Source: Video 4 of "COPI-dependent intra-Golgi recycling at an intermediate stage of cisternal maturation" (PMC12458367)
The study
The authors film individual Golgi cisternae in living Saccharomyces cerevisiae to learn how resident Golgi proteins recycle, and test which vesicle-forming machinery is involved.

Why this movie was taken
It is the control, with normal COPI coat activity, for an experiment in which rapamycin anchors COPI to ribosomes (Sec21-FRB, Rpl13A-FKBPx2 strain). No rapamycin here, only solvent. Green: GFP-tagged Vrg4, a Golgi transmembrane protein. Red: mScarlet-tagged Sec7, a Golgi-associated exchange factor. Cells appear in grey. Top: complete average projections of confocal z-stacks (20-30 sections, 0.30 µm steps). Bottom: same field, edited to include only the single cisterna that was tracked. 2 s between frames, 23°C; printed clock (min:s) runs 00:00 to 06:00. No scale given.

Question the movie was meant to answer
How do the Vrg4 and Sec7 signals of an individual cisterna change over time when COPI is working normally?

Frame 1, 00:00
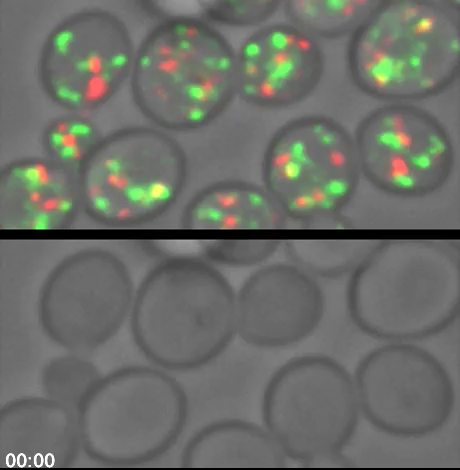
Each yeast cell keeps its Golgi as separate cisternae scattered through the cytoplasm rather than in a stack, so a single compartment can be followed over time. Vrg4, the GDP-mannose transporter, spans the membrane of early cisternae. Sec7 is a peripheral protein that activates Arf1 and is recruited from the cytosol to late, trans-Golgi membranes. Earlier live imaging showed that a cisterna matures, losing early residents as it gains late ones; each phase lasts about 1-3 minutes (PMC4758959). COPI vesicles are thought to carry residents such as Vrg4 back to younger cisternae. With COPI active, this control sets the normal course and timing of that exchange, against which the tethered-COPI cells can be judged.

At time zero each cell holds a mixed-age population: many puncta carry mostly Vrg4, others mostly Sec7, so the two residents are largely segregated. A few puncta carry both, such as one in the budding cell just left of the rightmost cell. These may be cisternae caught in transition, though a projection through the whole cell can also superimpose two neighbours at different depths. The edited view shows no cisterna yet, so the tracked one has probably not formed or become detectable. A single frame cannot show maturation; that needs one cisterna's signals over time.

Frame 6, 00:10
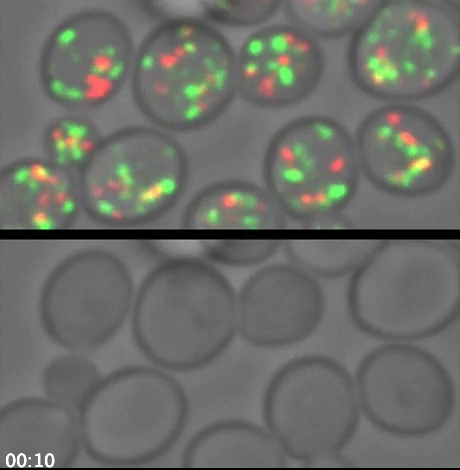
Over these ten seconds the cisternae mostly change position rather than identity. They jostle through the cytoplasm independently, as expected for an unstacked Golgi, and nearly all keep their dominant resident: a bright Vrg4 cisterna and a lone Sec7 cisterna in the budding cell just left of the rightmost one barely change.

The double-labelled punctum in that cell loses its Sec7 signal within about four seconds, leaving Vrg4 alone beside a separate Sec7 cisterna. Maturation should run the other way, so this was probably two neighbours overlapping in projection, and my earlier suggestion that it might be in transition looks weaker. In the rightmost cell, Sec7 and Vrg4 structures come to overlap just as quickly, which again fits movement better than conversion.

In earlier imaging of yeast, a cisterna kept each resident for about 1-3 minutes (PMC4758959), so little turnover is expected yet. The tracked cisterna has still not appeared.

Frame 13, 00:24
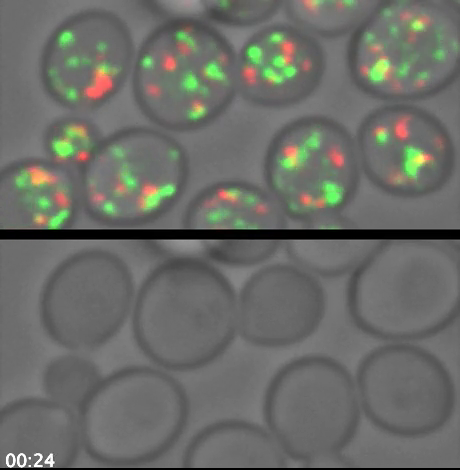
Most cisternae still hold their identity while they move, but one Vrg4 cisterna may be starting to gain Sec7. In the budding cell just left of the rightmost one, the Vrg4 cisterna that had briefly overlapped Sec7 dims over these 14 seconds and takes on Sec7 signal from about 00:16, keeping both to 00:24. That order fits early maturation, with Sec7 recruited from the cytosol before Vrg4 has left. Its Sec7-rich neighbour stays right beside it, however, so overlap in projection could produce the same mix.

In the large cell at the upper right, several Vrg4 puncta gather into one brighter structure with some Sec7 that lasts about ten seconds. They may be clustering or fusing; the projection cannot say which.

Elsewhere, a prominent Sec7 compartment in the upper-left cell persists throughout, so late cisternae can keep Sec7 for at least 24 seconds. The edited view remains empty, so neither candidate has been isolated as the tracked cisterna.

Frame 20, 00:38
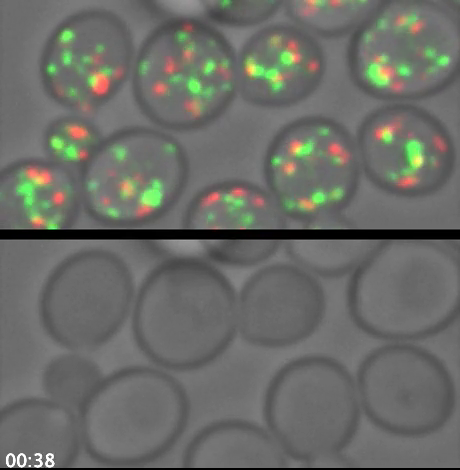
At least one cisterna now looks as though it is finishing the switch from Vrg4 to Sec7. In the cell just left of the rightmost one, a punctum carrying both residents separates from a Sec7-rich neighbour by about 00:28, then loses most of its Vrg4 while keeping Sec7 through 00:38. It is probably the candidate noted earlier. Because it now stands apart, simple overlap is a weaker explanation, and the order fits residents leaving as late proteins persist. COPI recycling could remove Vrg4, but the frames show only the loss.

In the large upper-middle cell, a Vrg4 structure touching Sec7 near the lower edge also fades over about ten seconds, leaving mainly Sec7. Here two adjacent cisternae remain possible.

In the small cell beside it, a bright Vrg4 cisterna instead moves onto a Sec7 one, producing a mixed signal by movement. The edited view is still empty, so neither candidate is yet shown as the tracked cisterna.

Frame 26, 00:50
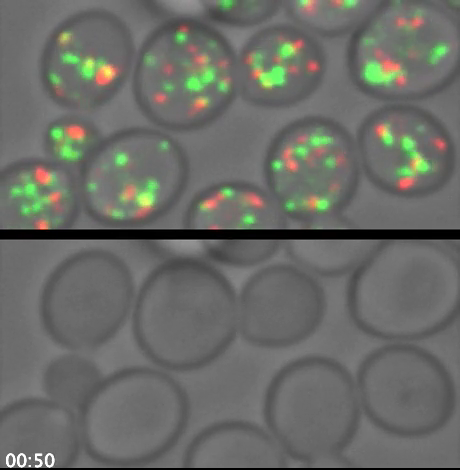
The clearest sign of maturation so far is in the upper-left cell, where a Vrg4 cisterna near the cell edge, away from any obvious Sec7 neighbour, takes on Sec7 as its Vrg4 weakens. Between 00:38 and 00:50 its Vrg4 falls by about 40% and its Sec7 rises about fourfold. Its isolation makes lateral overlap less likely, and the change builds over about ten seconds, as expected if Sec7 is recruited from the cytosol before Vrg4 has been fully removed.

In the large lower-left cell, a central cisterna seems to be further along: it has both residents at 00:38 and is mostly Sec7 by about 00:48. Vesicles carrying Vrg4 away could account for this, but none are resolved.

Other mixed signals arise by contact. The large Sec7 compartment in the upper-left cell already has Vrg4 structures against it at 00:38, and their overlap grows from about 00:46. The bright Vrg4 structure in the lower-left cell overlaps adjacent Sec7 in the same way. The edited view remains empty, so the tracked cisterna is still unidentified.

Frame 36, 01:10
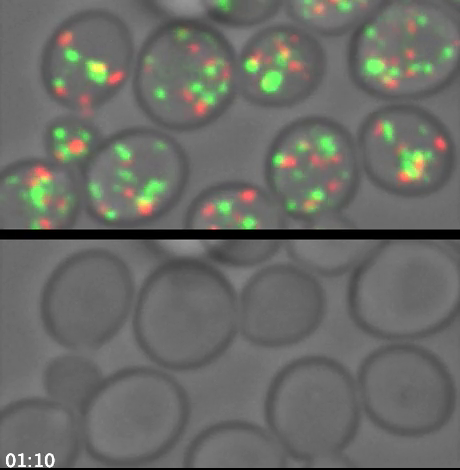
The isolated cisterna near the edge of the upper-left cell now appears to complete its switch. It carries both residents at 00:50, Sec7 overtakes Vrg4 by about 00:58, and little Vrg4 remains at 01:10. With its earlier Sec7 gain, this is the best-supported maturation here: the late protein arrives before the early one leaves, over roughly half a minute. Vesicles could carry the Vrg4 away, with COPI the proposed coat, but the movie reports neither vesicles nor coat.

In the same cell, the large Sec7 compartment stretches and separates into pieces by about 00:58. The piece lying at the neck to this cell's small bud then weakens, and faint Sec7 signal reaches into the neck by 01:08. The compartment may have fragmented, or several late cisternae may simply have drifted apart; movement toward the bud is possible.

In the large lower-left cell, the mixed structure shifts toward Sec7 at its outer side while Vrg4 persists alongside, so crowding leaves this ambiguous. An upper Vrg4 cisterna shows only a passing Sec7 overlap. The edited view is still empty.

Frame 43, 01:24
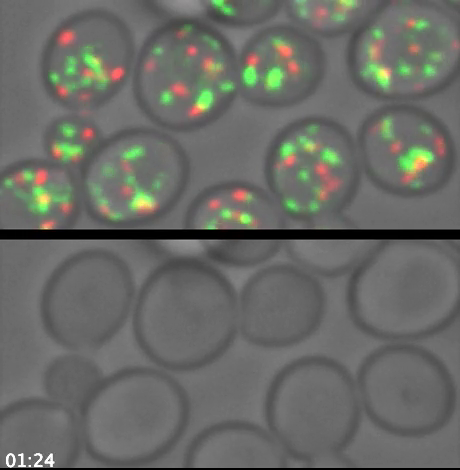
Over these 14 seconds, cisternae mainly regroup, with no new exchange of residents as clear as the one in the upper-left cell, whose switched cisterna loses its last Vrg4 by about 01:16 and goes on gaining Sec7. In that cell the central cluster, which carried both Vrg4 and Sec7, loosens from about 01:20 into several smaller Vrg4 structures interspersed with Sec7. At least part of its mixed signal therefore came from crowded cisternae, although some may have divided.

The large upper-middle cell gives a useful counterexample to maturation: Vrg4 structures converge on Sec7 near the lower edge by 01:14, then the signals partly separate, leaving a bright Vrg4 body with a Sec7 tail at 01:24. A maturing cisterna should lose Vrg4, so contact explains this better.

In the large lower-left cell, Vrg4 and Sec7 overlap more by 01:24, but crowding still hides which membrane carries each. In the small bud of the upper-left cell, the large Sec7 compartment gives way to a smaller peripheral punctum, by movement, division or Sec7 loss. The tracked cisterna has still not appeared.

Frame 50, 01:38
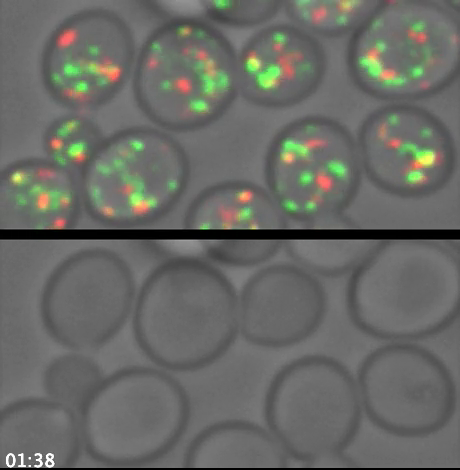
The best new candidate for maturation is a small cisterna at the lower-left edge of the large lower-left cell. At 01:24 Vrg4 and Sec7 lie side by side there; they merge into one mixed punctum within a few seconds, and by 01:38 Sec7 dominates. This fits Vrg4 leaving a membrane that keeps Sec7, but because the signals began as neighbours, it is weaker evidence than the isolated cisterna seen earlier.

In the same cell, the bright mixed structure resolves into a Vrg4 body against a Sec7 body, so crowding probably explains much of its overlap. Vrg4 puncta also line up into a strand across the cell from about 01:32, which loosens by 01:38. It could be a brief tubular connection or cisternae aligned in projection.

In the large upper-middle cell, the Vrg4 body loses its Sec7 tail and stays rich in Vrg4, supporting contact rather than maturation. The tracked cisterna has still not appeared.

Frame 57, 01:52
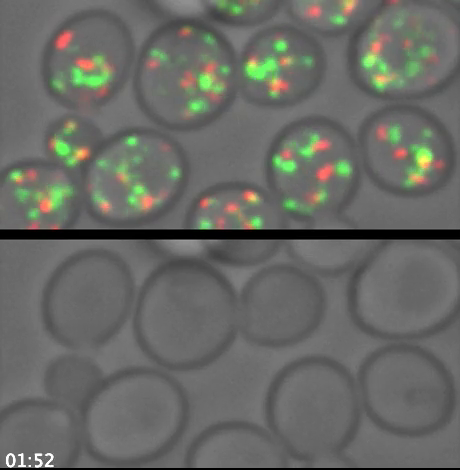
Most mixed signals in this interval again come from cisternae meeting and parting rather than converting. In the small cell beside the large upper-middle one, a punctum carrying both residents presses into the bright Vrg4 cluster around 01:42-01:44, then stands apart again at 01:50, still mixed. In the cell just left of the rightmost one, a mixed punctum resolves into adjacent Sec7 and Vrg4 bodies. In the upper-left cell, scattered Vrg4 cisternae gather into a bar beneath a Sec7 structure without an obvious change of resident, while the cisterna that had switched near the cell edge holds steady Sec7 with no Vrg4.

In the large lower-left cell, the small candidate at the lower-left edge stays Sec7-dominated, so its switch was not just a momentary overlap. Nearby, the Sec7 body looks mixed at 01:48-01:50, then mostly Sec7 at 01:52, with Vrg4 beside it; displacement or Vrg4 loss could explain that. The rightmost cell's bright mixed structure keeps both residents throughout, showing no net switch. The tracked cisterna has not yet appeared.

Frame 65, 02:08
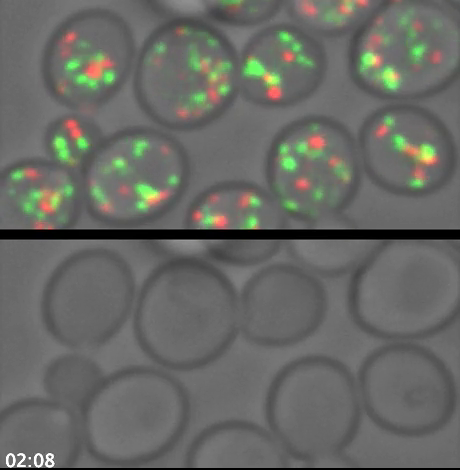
The clearest maturation in this interval is in the small bud of the upper-left cell, where two mixed cisternae both shift toward Sec7. The one on the side facing the large lower-left cell loses most of its Vrg4 by about 01:58 and stays Sec7-rich; the upper one changes more slowly, with Vrg4 falling to nothing and Sec7 more than doubling by 02:08. Sec7 persists or rises as Vrg4 fades, the order expected when residents are removed cisterna by cisterna. The upper one stands apart and is better evidence; the other starts beside bright Vrg4 cisternae, so displacement could contribute.

In the large lower-left cell, Vrg4 cisternae instead gather against a stretched Sec7 body and overlap it from about 02:00, most likely by contact. Its small lower-left candidate remains Sec7-dominated but dimmer.

In the upper-left cell, the Vrg4 bar breaks into separate puncta around a persistent Sec7 compartment, so it was probably clustered cisternae. The cisterna at that cell's edge that switched before 01:10 held steady Sec7 to about 01:54 and is down by roughly a third at 02:08. With no Vrg4 returning, it is probably releasing Sec7 late in its life, although division or movement could contribute. The tracked cisterna has not appeared.

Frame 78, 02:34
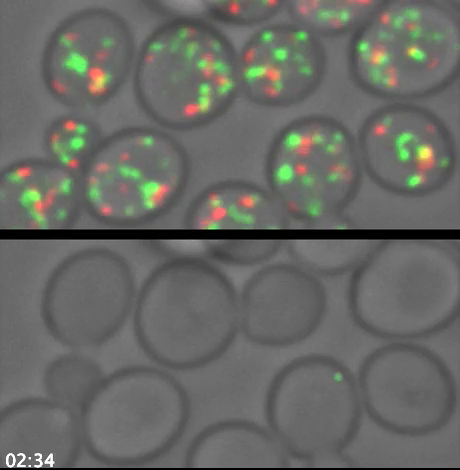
The tracked cisterna has now appeared, as an early Golgi compartment. Near the upper edge of the cell just left of the rightmost one, a faint Vrg4 punctum is present in the edited view by 02:26, absent at 02:20, and brighter by 02:34, with no visible Sec7. It is probably a young cisterna accumulating Vrg4, some delivered by COPI vesicles from older cisternae and some newly made, though the frames show only the gain. Because the view is edited, its start may also mark when the cisterna became separable from its neighbours, which crowd it in the full projection.

The same cell's brightest Vrg4 cisterna stays Vrg4-rich throughout, so cisternae in one cytoplasm are not synchronized. In the rightmost cell, a mixed structure keeps both residents, longer than expected for a single switch, which suggests closely apposed cisternae. In the upper-left cell, scattered Vrg4 puncta gather into one body beside Sec7, by clustering or fusion.

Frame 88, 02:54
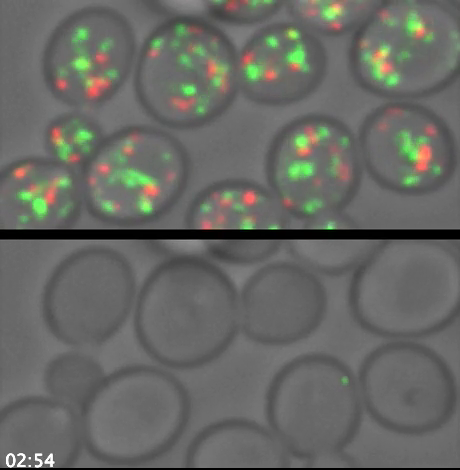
The tracked cisterna is still in its early phase, holding Vrg4 with no detectable Sec7 through 02:54, about half a minute after it appeared. Its Vrg4 continues to build until about 02:42-02:46, reaching roughly one and a half times its 02:34 level, then falls back near that level by 02:52-02:54 as it settles close to the cell edge. Filling seems complete, and with no Sec7 the fall may be fluctuation rather than the start of lasting removal.

Elsewhere, crowding still explains much of the overlap. In the large lower-left cell, Vrg4 and Sec7 bodies that start side by side overlap strongly at 02:48-02:50, then separate by 02:54 with both signals still bright, as expected for contact. In the rightmost cell, the long-lived mixed structure becomes a Sec7 body beside Vrg4 from about 02:48; apposed cisternae probably shifted apart, though Vrg4 loss could contribute. In the upper-left cell, the gathered Vrg4 body spreads into a strand and smaller puncta, favouring clustering over the fusion I had left open.

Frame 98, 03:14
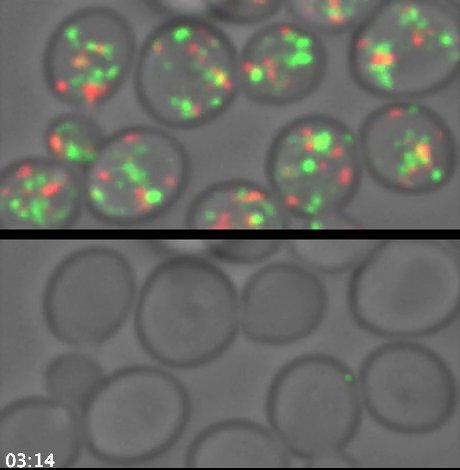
The tracked cisterna remains an early compartment, still carrying Vrg4 without detectable Sec7 at 03:14, almost 50 seconds after it appeared. It stays at the cell edge, and its Vrg4 signal dips at 03:10 but recovers, so sustained Vrg4 loss has not begun.

A cisterna in the same cell does seem to be maturing. Two adjoining Vrg4 cisternae separate by about 03:04; the one farther from the tracked cisterna then dims to about half, shows some Sec7 from about 03:08, and is a weak mixed punctum by 03:14, while its partner stays bright with Vrg4. No Sec7 body lies against it, so local Sec7 recruitment during Vrg4 removal is more likely than overlap. The unequal fates suggest that each cisterna keeps its own maturation timing, even within one cytoplasm.

Contact explains other mixing better: in the large lower-left cell, Vrg4 overlaps Sec7 from about 03:04 to 03:10, then emerges still bright beside it.

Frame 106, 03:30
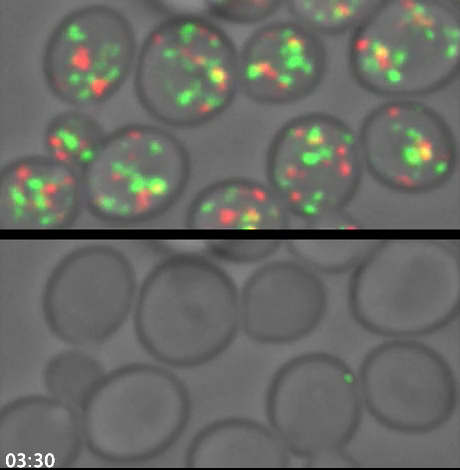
The tracked cisterna is still early, holding Vrg4 with no detectable Sec7 more than a minute after it appeared. Its Vrg4 weakens at 03:22-03:24 but is as bright as before by 03:28, so this is fluctuation rather than sustained removal.

The maturing cisterna in the same cell, by contrast, appears to finish its switch. It is still evenly mixed at 03:22, becomes mostly Sec7 from 03:24 and has lost nearly all its Vrg4 by 03:28-03:30, roughly 20 seconds after Sec7 was first seen there. Its position apart from other bright bodies supports true conversion; what carries the Vrg4 away is not visible.

In the large lower-left cell, the brightest Vrg4 cisterna acquires overlapping Sec7 from about 03:22 and keeps it to 03:30. It may be starting to mature, but a Sec7 body lies against it. In the small cell beside the large upper-middle one, a similar overlap reverses within seconds, leaving Vrg4 bright, as contact would predict.

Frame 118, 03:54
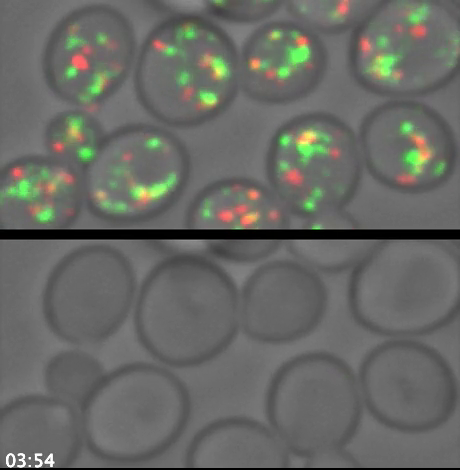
The tracked cisterna has reached the end of its early phase and begins its exchange. It holds Vrg4 without Sec7 to about 03:44, and Sec7 first becomes detectable on it at 03:46, while Vrg4 is still present. Vrg4 then drops within about six seconds, apart from a brief return at 03:50, and is essentially gone at 03:52-03:54, about 85 seconds after the cisterna appeared. Unlike the earlier dips, this decline comes with Sec7 arriving, so Vrg4 removal is more likely than fluctuation. Sec7 is still weak and not yet steady.

In the small cell beside the large upper-middle one, a cisterna near the left edge does convert: it is Vrg4-rich to 03:40, evenly mixed by 03:42-03:46 and mostly Sec7 by 03:52-03:54. A Sec7 neighbour remains distinguishable beside it, favouring maturation over simple overlap.

In the large lower-left cell, the bright Vrg4 cisterna I thought might be maturing is largely Vrg4 again from 03:34, so contact is more likely. Its Vrg4 bodies later align in an arc along the cell edge.

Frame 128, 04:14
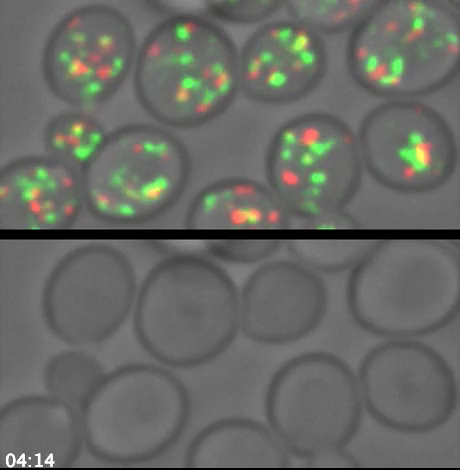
The tracked cisterna completes its switch: where its Vrg4 was lost, a Sec7 punctum takes over. In the full projection the site is briefly mixed at 03:56, carries Sec7 alone from 03:58, and roughly doubles its Sec7 by 04:14 with no Vrg4. The edited view shows the same Sec7 signal at 03:58-04:02 and nothing reliable after that. The punctum stays where the cisterna had rested against the cell's upper-right edge, so it is very probably the same membrane, now recruiting Sec7 from the cytosol. Vrg4 and Sec7 overlapped for only about ten seconds.

In the same cell, the mixed structure near the top becomes almost purely Sec7 by 04:14. Because the Vrg4 cluster below it breaks into separate puncta at the same time, Vrg4 loss and simple separation are both possible. A second Sec7 body lower in the cell persists throughout.

In the large lower-left cell, the Vrg4 arc breaks up from about 04:00, then partly regroups over Sec7, so it was probably aligned cisternae rather than one continuous membrane.

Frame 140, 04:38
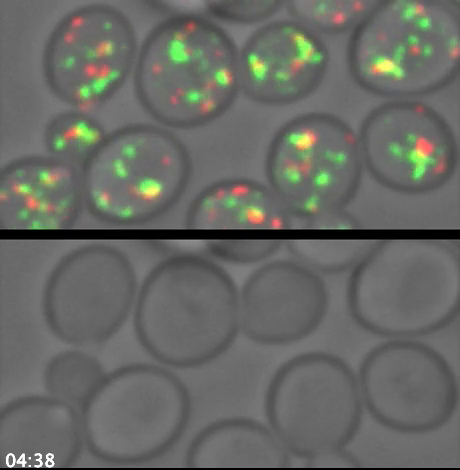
The tracked cisterna appears to be in its late phase. The Sec7 punctum at the upper-right edge of its cell stays at the same site through 04:38, slowly brightening and never regaining Vrg4, as a maturing cisterna should. The edited view is empty, so the identity rests on this unbroken position since the Vrg4 was lost.

A mixed punctum in the large upper-middle cell is mainly Sec7 by 04:18, stands apart from its Vrg4 neighbour by 04:22, then weakens into small Sec7 spots by 04:38. It may be shedding Sec7 as it ends its late stage, although separation from its neighbour could explain the first change. The lower Sec7 body in the tracked cisterna's cell also fades and disperses from about 04:32, probably by Sec7 release or fragmentation. Above it, the purely Sec7 body regains Vrg4 overlap from about 04:26, which fits renewed contact, not reversed maturation.

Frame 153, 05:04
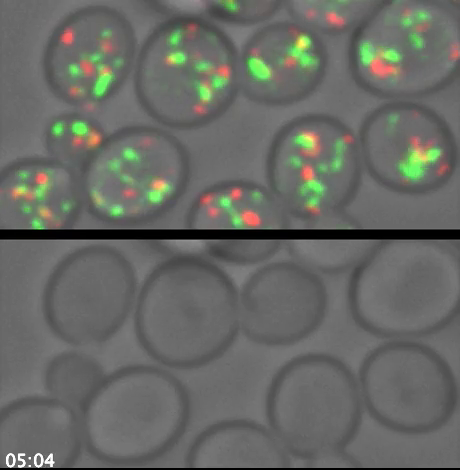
The tracked cisterna keeps recruiting Sec7. The punctum at the upper-right edge of its cell nearly doubles in Sec7 between 04:38 and 05:04, still without Vrg4, although a separate Vrg4 cisterna comes close beside it from about 04:56. The edited view stays empty.

Elsewhere most mixed structures resolve into separate compartments with both signals still bright, so apposed cisternae moving apart explains more than conversion does. In the large lower-left cell, the bright Vrg4 body splits by 04:56 into puncta flanking a Sec7-rich one. In the small cell beside the large upper-middle one, the mixed cisterna near the left edge is strongly Vrg4 by 05:04, the wrong direction for maturation. The large upper-right cell is more ambiguous: its mixed body becomes mainly Sec7 between 04:52 and 05:00, but bright Vrg4 puncta appear beside it, so separation is at least as likely as Vrg4 loss.

In the tracked cisterna's cell, a Sec7 body under the upper mixed structure stretches downward from about 04:48 and stands apart, compact and bright, by 05:00. Late cisternae have probably moved or divided there, rather than one newly gaining Sec7.

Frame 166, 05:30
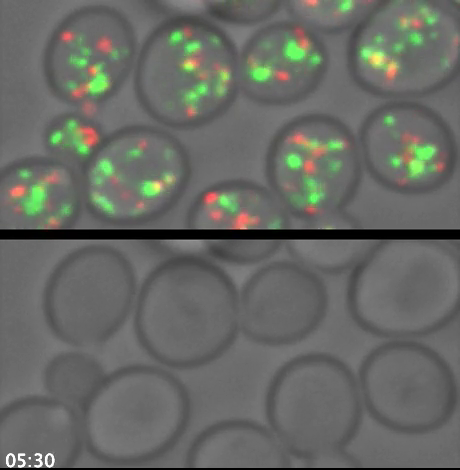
The tracked cisterna seems to reach the end of its late phase. Its Sec7 punctum stays bright to about 05:26, then drops sharply by 05:28-05:30, about 90 seconds after Vrg4 was lost. Sec7 release would explain this, but a Vrg4 cisterna moves against it in the same seconds, so displacement is possible. The edited view stays empty.

The strongest new candidate for maturation is in the small bud of the upper-left cell, where the mixed cisterna facing the large lower-left cell turns Sec7-rich by about 05:20, then is part of a large, bright Sec7 body by 05:26-05:30. A smaller Sec7 neighbour lay beside it at 05:04, so joining or clustering of late compartments probably adds to the size.

In the tracked cisterna's cell, the mixed body near the top keeps both residents to about 05:16, then becomes mostly Sec7 by 05:22-05:26. A Vrg4 strand emerges from its side as it does so, which favours two cisternae separating over Vrg4 retrieval. In the large upper-right cell, Sec7-rich structures regain Vrg4 overlap by 05:30, opposite to maturation.

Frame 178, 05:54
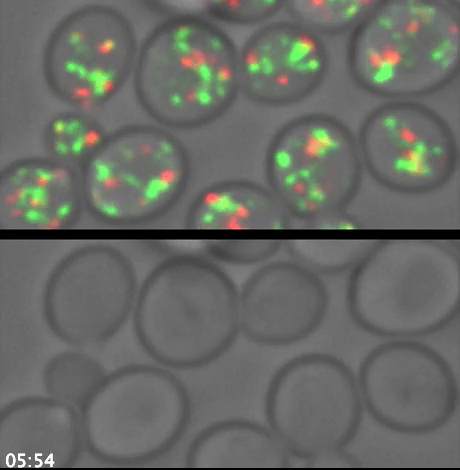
Compartments mostly meet and part over these 24 seconds. In the small bud of the upper-left cell, the large Sec7 body divides: a small Sec7 punctum separates from it by 05:38, crosses along the bud's upper side, and comes onto Vrg4 puncta at the opposite edge by 05:46. The mixed punctum there from about 05:48 is therefore better explained by contact than by Sec7 recruitment. The remaining Sec7 body is smaller and more compact, without regaining Vrg4, consistent with its earlier switch.

In the large lower-left cell, a mixed punctum beside the bright Vrg4 body becomes Sec7-rich, through Vrg4 loss or separation. The large upper-right cell's mixed cluster resolves into Sec7 against a bright Vrg4 body.

In the cell that held the tracked cisterna, the Sec7 left at its site fades almost completely by about 05:38-05:40, as expected if a late cisterna ends by releasing Sec7, though the neighbouring Vrg4 cisterna could have displaced it. Upper Sec7 again overlaps Vrg4, while an isolated Vrg4 cisterna at the left stays bright.

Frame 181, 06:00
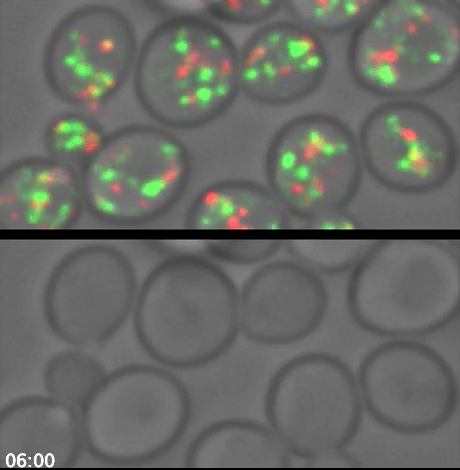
The Golgi ends the six minutes as it began, with separate Vrg4-rich and Sec7-rich cisternae sharing each cytoplasm. With conversions seen along the way, this suggests a steady state in which new early cisternae replace maturing ones.

These six seconds bring mostly rearrangement. In the large lower-left cell, the overlap between Vrg4 and Sec7 clears by 05:56; Vrg4 stays bright while the Sec7 body stretches along the cell edge, as expected for apposed compartments shifting. In the small bud of the upper-left cell, Sec7 in the upper-left mixed punctum lies to one side of Vrg4 by 06:00, which fits contact better than maturation. The large Sec7 body there broadens and loosens, perhaps separating into late compartments.

The edited view stays empty. Over the whole movie, the tracked cisterna held Vrg4 for about 85 seconds, exchanged it for Sec7 within about ten seconds, and was followed at its site by a Sec7 punctum for about 90 seconds more. The upper-left cell's isolated cisterna shows the same order with a longer overlap. COPI's role needs the tethered-COPI comparison.

